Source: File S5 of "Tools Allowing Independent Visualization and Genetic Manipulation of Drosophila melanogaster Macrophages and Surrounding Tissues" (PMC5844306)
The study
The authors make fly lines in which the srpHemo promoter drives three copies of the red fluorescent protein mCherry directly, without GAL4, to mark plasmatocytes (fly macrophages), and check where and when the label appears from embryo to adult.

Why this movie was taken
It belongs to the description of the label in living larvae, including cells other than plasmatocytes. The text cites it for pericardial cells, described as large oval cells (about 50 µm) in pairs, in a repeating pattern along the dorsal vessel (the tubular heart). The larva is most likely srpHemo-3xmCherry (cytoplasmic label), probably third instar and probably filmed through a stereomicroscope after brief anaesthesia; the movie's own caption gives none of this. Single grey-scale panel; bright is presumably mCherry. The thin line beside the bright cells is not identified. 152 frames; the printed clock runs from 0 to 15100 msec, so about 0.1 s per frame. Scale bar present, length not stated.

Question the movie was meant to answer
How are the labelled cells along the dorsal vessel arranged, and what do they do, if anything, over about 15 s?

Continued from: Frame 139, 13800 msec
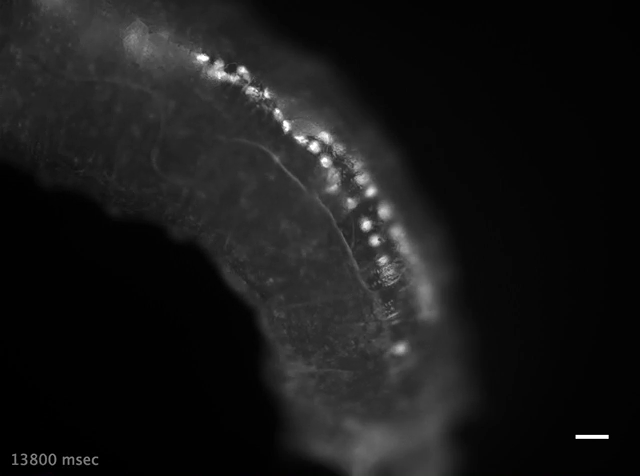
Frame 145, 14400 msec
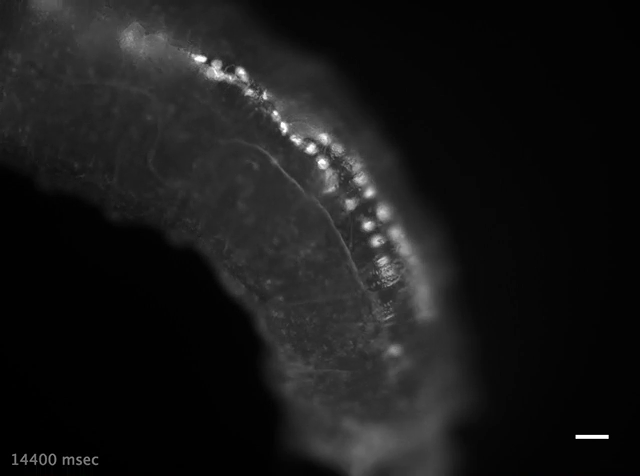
The heart probably contracts twice, about 400 msec apart. In the wide stretch, the pericardial cells nearer the thin line move toward their partners by 14000 msec, the gap reopens near 14200, and it narrows again by 14400. The second closing looks different because the opposite row moves toward the line more than the nearer row does, but this happens during a body movement that shifts both rows.

That movement is abrupt. After 14200, and mostly between 14300 and 14400 msec, both rows, the crowded end, the thin line and the larva's edge opposite the vessel all step back toward the belly side, reversing much of the displacement built up since 12200. A short curved structure sharpens deeper in the body, as tilting would cause. Relaxation of the body wall is a probable cause.

The cell beyond the wide end dims at 13900 msec, while the rows are still apart, stays fairly bright from 14000 to 14300 even with the rows close, and dims slightly by 14400. It again fails to follow the rows.

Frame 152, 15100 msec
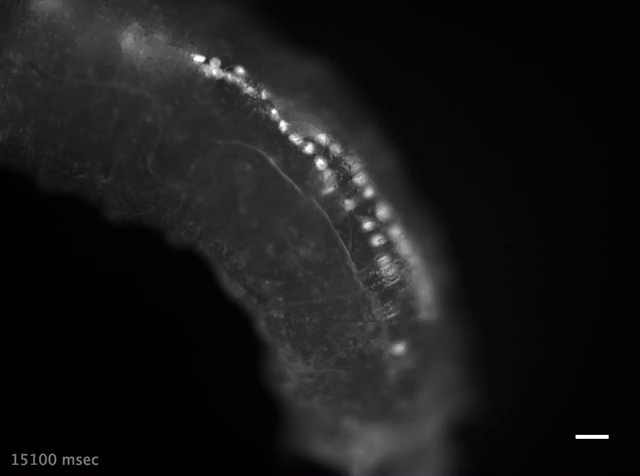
The heart probably narrows twice more, near 14700 and 15100 msec, keeping close to three beats per second to the end. In the wide stretch, the pericardial cells nearer the thin line part from their partners by 14600 msec, are at their closest at 14700, begin to part at 14800, stand apart at 14900, then close in through 15000 to 15100. The opposite row hardly moves, so a change in the unlabelled tube's width fits better than sideways carriage.

The cell beyond the wide end is bright at 14500–14600 msec, dims with the narrowing at 14700, is bright again at 14800–14900, nearly lost at 15000 and bright at 15100, with the rows closest. It coincides with one narrowing and not with the next, so rates cannot be read from this cell.

Nephrocytes in the middle of the chain and at the crowded end finish slightly nearer the belly side, as does part of the thin line, probably through body movement. No cell changes its order along the vessel over 15 s, supporting tethered, passive cells.

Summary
The larval heart, an unlabelled muscular tube, probably beats steadily throughout and carries the mCherry-labelled pericardial cells tethered beside it. These nephrocytes are not known to contract, so their motion reports forces from neighbouring tissue. In the wide stretch, the gap between the two rows narrows and reopens about 42 times in 15 s, every 300–400 msec, or about 2.8 times per second, with no pause and no slowing. This fits dissected control larval hearts, at about 159 and 189 beats per minute (PMC4758921). The swing is about a third of a cell's width, is made mostly by the row nearer the thin line, is strongest midway along the wide stretch and is not detectable at the crowded end. The cell beyond the wide end repeatedly leaves focus, but its fading keeps no fixed relation to this rhythm.

Slower movements are superimposed. Rows, crowded end, thin line and the larva's edge shift together, with abrupt shared steps near 1800, 4400, 6600, 10800 and 14400 msec. The crowded end often moves farther, as in its slide from 3200 to 4300 and its excursion around 12200–12700, when the larva's edge opposite the vessel moves inward. Body-wall muscle is the probable cause. The cells keep their order for 15 s, with no sign of migration.

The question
The movie answers partly. The arrangement is fairly clear: a chain of large, rounded to oval cells follows the dorsal line, forming two facing rows across a dark gap in the wide stretch and crowding together elsewhere (0, 3000 and 15100 msec). Strict one-to-one pairing and segmental repetition are not clear, and the 50 µm size cannot be checked without the bar's length. The cells are moved passively by a regular beat (for example 8100–9100 msec) and by body movement (4300–4400, 12200–12700). Pericardial identity rests on position and appearance. The vessel wall is unseen, so reading the rhythm as contraction and refilling is an inference; about three to four frames per beat are also too few to resolve its shape or direction of travel.

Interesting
First, the row nearer the thin line swings several times more with the beat than its partner, and some of its cells sharpen as they part. The asymmetry is clear, its cause uncertain: looser attachments, or a tilted larva that turns the other row's motion into depth. Filming flat, dorsal-up larvae with labelled heart muscle and attachments would test it.

Second, the beat fades toward the crowded end. That would fit a strongly contracting heart chamber in the wide stretch and a quieter aorta beyond it, but the crowded end may also be held more tightly or seen at another angle. Labelled heart muscle and valve cells would settle which part is which.

Third, the nephrocytes differ in brightness, partly through focus. Some mCherry might be protein taken up from haemolymph, as nephrocytes do through Cubilin and Amnionless (PMC8476815), and not made through srpHemo. This is a guess. Measuring brightness in focused stacks, detecting mCherry transcripts, and knocking down either receptor in nephrocytes would test it.

